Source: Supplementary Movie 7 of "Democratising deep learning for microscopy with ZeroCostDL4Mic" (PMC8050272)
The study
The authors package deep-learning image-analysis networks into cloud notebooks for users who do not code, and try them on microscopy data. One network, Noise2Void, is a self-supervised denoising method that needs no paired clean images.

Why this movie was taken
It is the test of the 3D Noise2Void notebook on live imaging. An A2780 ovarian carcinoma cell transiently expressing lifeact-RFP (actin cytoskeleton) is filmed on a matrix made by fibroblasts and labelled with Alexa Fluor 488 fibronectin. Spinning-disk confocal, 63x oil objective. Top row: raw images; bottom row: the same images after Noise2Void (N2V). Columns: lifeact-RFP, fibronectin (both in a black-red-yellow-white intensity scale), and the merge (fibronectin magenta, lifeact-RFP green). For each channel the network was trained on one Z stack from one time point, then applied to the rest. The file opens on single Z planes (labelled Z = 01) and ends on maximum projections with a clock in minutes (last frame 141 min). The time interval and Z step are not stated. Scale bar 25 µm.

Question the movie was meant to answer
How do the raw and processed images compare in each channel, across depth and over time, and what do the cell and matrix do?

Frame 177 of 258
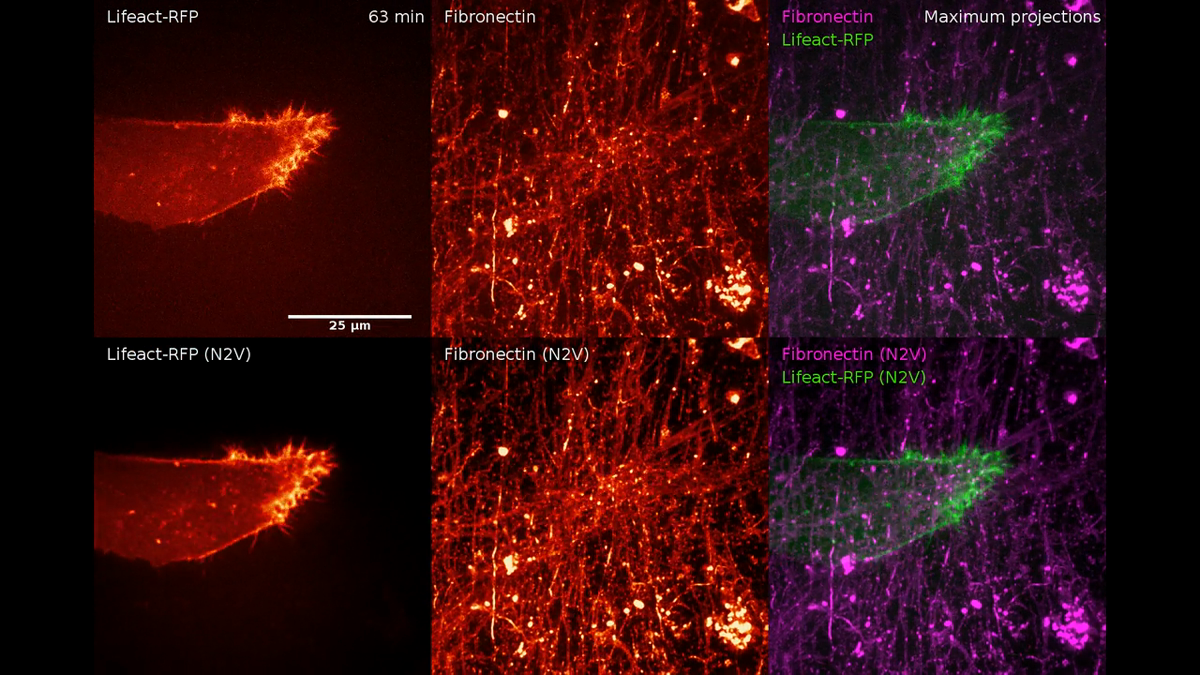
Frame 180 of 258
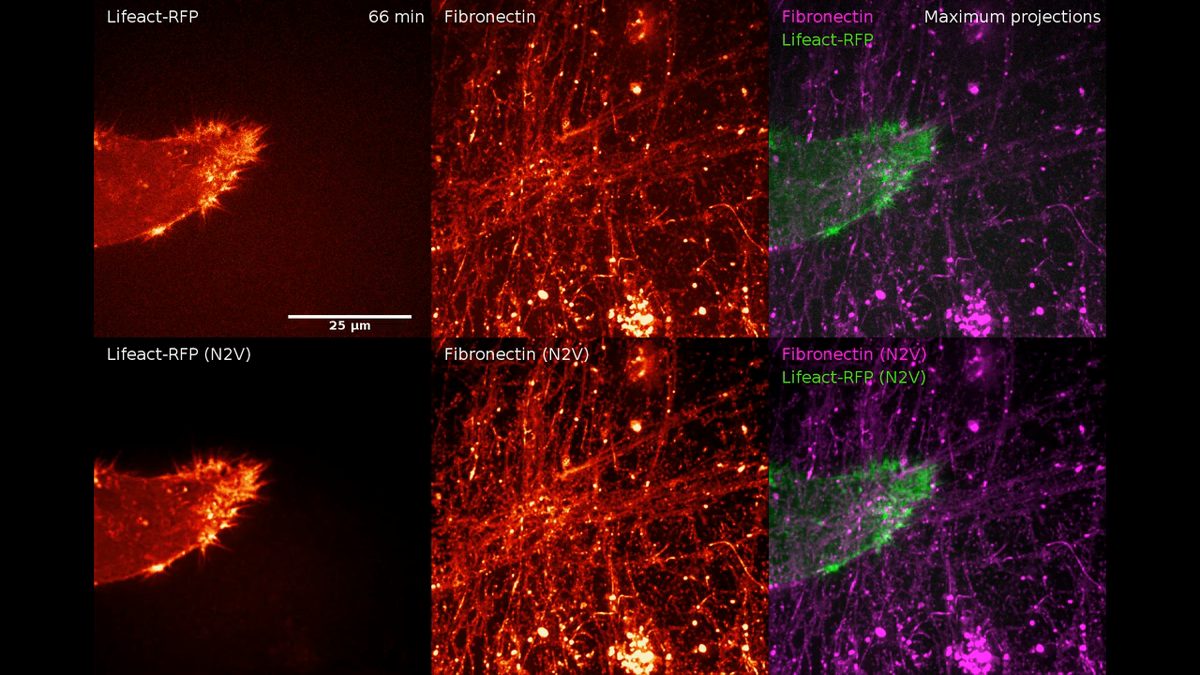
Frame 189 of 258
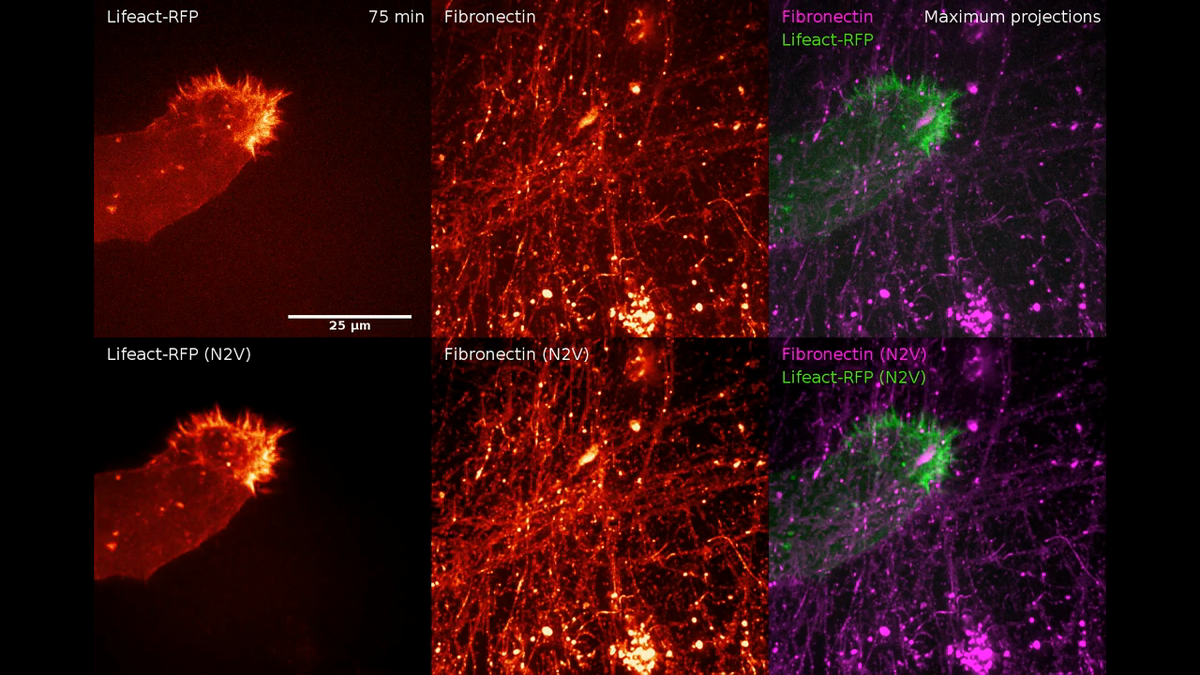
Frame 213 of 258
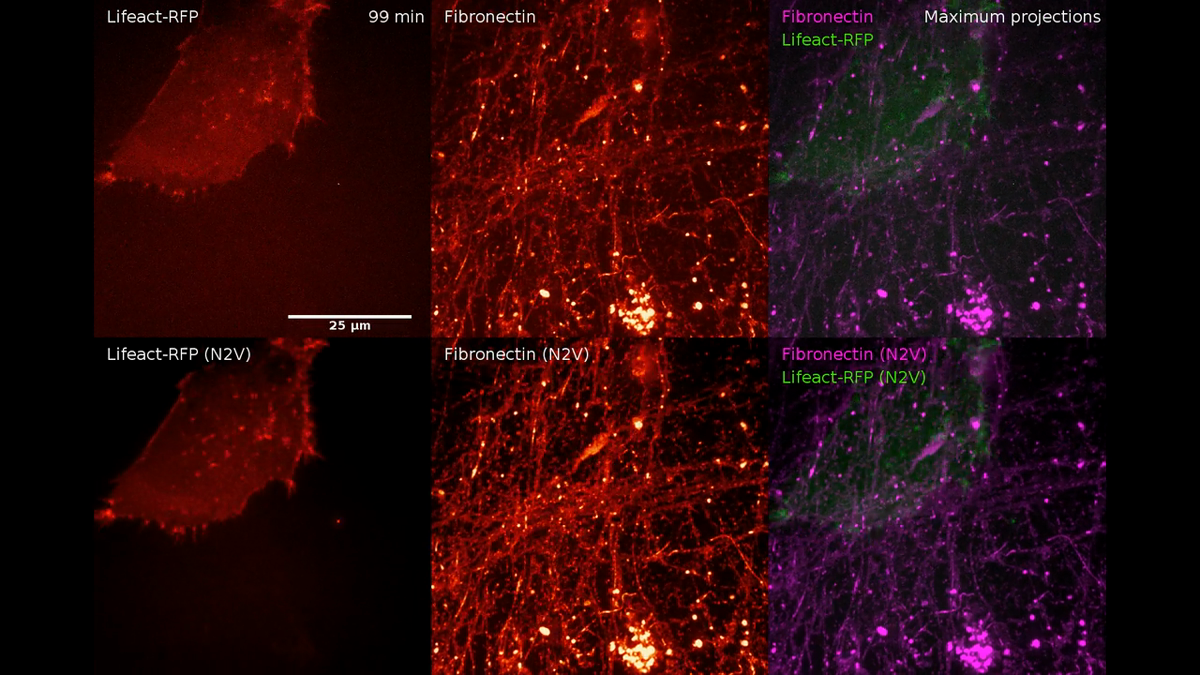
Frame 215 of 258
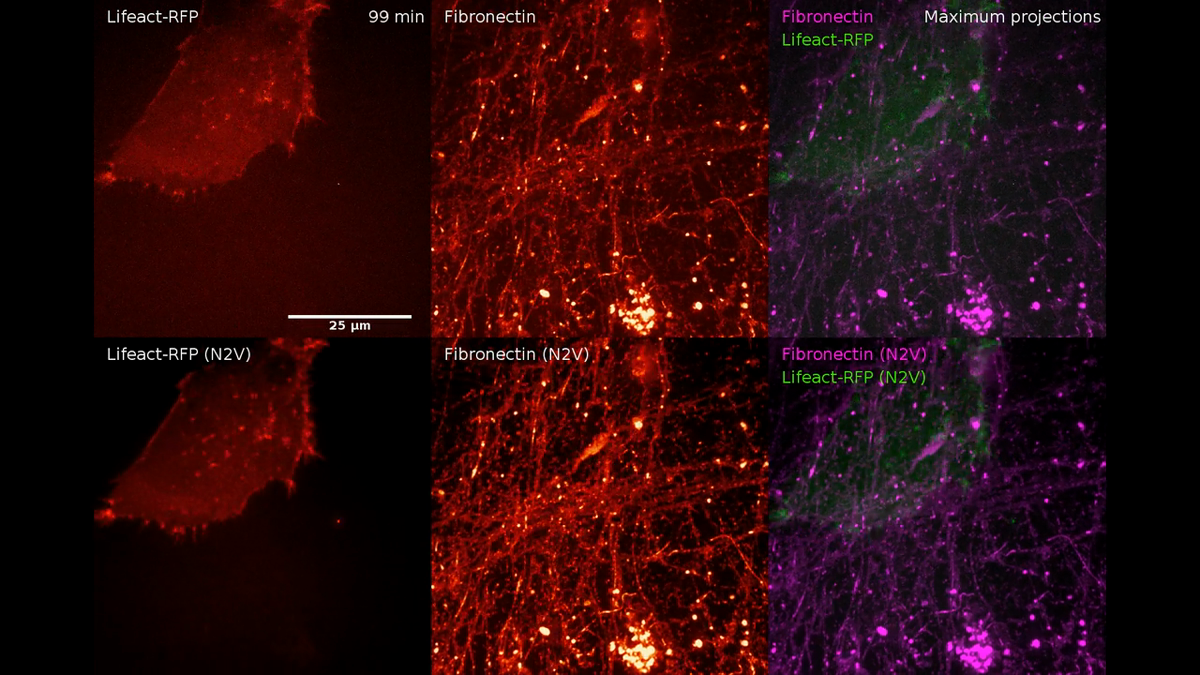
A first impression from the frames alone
Actin density at the front and matrix displacement do not rise together; the largest drag follows dispersal of the dense cap. Seen: while the front goes from compact crescent to wedge (54-63 min), nearby strands move no more than about 0.2 µm as the tip gains much of its 13 µm. The largest matrix displacement, about 9 µm at the cable end (117-129 min), comes as the bright cap disperses into a dim, broad front that still gains about 10 µm. Inference: the dense spiked cap may be a probing state that transmits little force, with traction exerted once actin is reorganised into a dispersed, adhesion-coupled front (clutch engagement). Against it: strands also converge by about 1 µm at 66-75 min while a cap is rebuilding, so the relation may be a sequence (build, grip, disperse, pull) or coincidence in one cell.

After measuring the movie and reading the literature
Actin-rich front and matrix movement: no consistent link
In one filmed cancer cell, one fibronectin cable moved about 4-5 µm forward while the bright actin cap at the cell front faded, but over the whole film we found no consistent relation between cap density and matrix movement.

The tests that would settle this idea cannot be run here: there is one cell, no full stacks, and no adhesion or myosin marker. A lagged correlation was not run. What follows is one cell and one tracked cable event.

As an ovarian cancer cell crawls through fibronectin, its front alternates between a spiky, actin-bright cap and a dimmer, broader edge. The first reader proposed that the dense cap grips weakly and that the matrix is pulled hardest once it disperses.

Two parts of the description hold. From 54 to 63 min the tip gains about 10 µm while nearby strands stay at the tracking floor: p90 1.10 µm against 0.92 µm far away. From 117 to 126 min the cap's bright area drops from 41 to 5 µm², and a cable at the right flank moves. In 3 of 3 patches, raw and denoised alike, it shifts 3.1-4.3 µm by 129 min and up to 5.7 µm by 138 min; two control deposits stay within about 0.8 µm in that direction. The reported 9 µm is about twice this.

The general rule is not supported. The most widespread displacement comes at 66-75 min, when 71% of patches within 10 µm of the cell move more than 1 µm, against 22% at 120-129 min, although peak displacement is highest in the latter. Across twelve windows cap area and displacement show no significant relation, a test able to exclude only strong ones. Within segments the sign changes: +0.75 at 66-99 min, but -0.65 at 102-141 min, where the cable event lies and as the first reader would predict. Little movement at 102-111 min with the densest cap also fits the first reader.

Direction argues against rearward traction: the cable travels with the tip, which advances 9.8 µm. Carriage by the passing flank is simpler, but contact and force are untested, and at 69-75 min the largest displacement was not forward. A deposit shifting sideways and then forward leaves grip-then-carry possible.

Cap brightness is an unsafe readout. The first of 13 planes already contains a bright cap at time 0, cell and matrix brightness recover at the 102 min recentre, and the channels fall out of step around 39-51 min.

The source paper uses this film only to show denoising: Fig. 4c, text and supplements. No other movie opened can test the idea. The nearest opened work compares sprout protrusions with matrix displacement; a review lists the 3D clutch as an open question. Interest is low.

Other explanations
1) Clutch engagement: dense cap transmits little force, dispersed adhesive front pulls (about 12%). For: quiet 54-63 min; little movement at 102-111 min with the densest cap; rho -0.65 at 102-141 min. Against: the front moves the cable forward, whereas coupling to rearward actin flow should pull it rearward; rho +0.75 at 66-99 min; the quiet 54-63 min phase is itself one of dispersal (cap 80 to 48 µm²).

2) Shared time trend or coincidence in one cell (about 18%). Cap area falls almost monotonically in the 66-99 and 102-141 min segments, so anything drifting in time correlates with it.

3) Imaging depth or field exit makes the cap look dispersed (about 10% as main cause at 117-129 min; substantial at 84-99 min). At time 0 the cap is as bright in plane 1 as in plane 4 of 13, so the stack clips it. Mean cell lifeact falls 70 to 39 over 66-99 min and is 74 after the 102 min recentre; fibronectin in the overlap goes 25.9 to 63.4. Bleaching does not reverse. Against at 117-126 min: cell mean falls only 65 to 57 while the cap area falls eightfold.

4) Noise2Void artefact: rejected, raw tracks agree.

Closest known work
Nearest opened: PMC6946139 (by keyword), matrix displacement around endothelial sprouts. Same: protrusion behaviour compared in time with local matrix displacement; force exertion is not continuous. Differs: collagen with beads, true 3D, positive link between sprout shape change and displacement, no actin-density measure found. Left as new: only a single-cell, single-event record of a fibronectin cable moving forward with the front.

PMC6158345 (opened by keyword): review. Same: clutch idea for retrograde flow. Differs: lists its conservation in 3D and force on 3D filopodia as open questions; no fibre tracking.

PMC8942371 and PMC2764386 (abstracts only): protrusion-retraction cycles and traction; dynamic protrusions driving collagen contraction. Other cells and matrices.

PMC4854413 (abstract only): actin-spike protrusions driving invasion into fibronectin matrix; no displacement in the abstract.

Kaukonen 2017, the dataset's stated source, was not found, so whether it describes this cell is unchecked.

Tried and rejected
- Optical flow across recentres: unusable, excluded.
- Long cumulative flow: 9-16 µm maxima, not confirmed by patch tracking; not relied on.
- Fibronectin at 36 and 39 min is pixel-identical in raw and N2V while lifeact changes, and at 48 min lifeact is recentred but fibronectin is not. Channels are out of step somewhere within 39-51 min; that period was left out of the window test, though the 43-interval test excludes only 36-39, 48-51 and the recentres. The jump at 51-54 min may be a skipped frame.
- The 66-75 min window starts right after a recentre, so settling may add movement; but 102-111 min does too and shows only 18%.
- Positive control: the tracker finds the visible cable displacement; deposits are controls.
- Inward motion toward the cap: medians near zero in most windows.

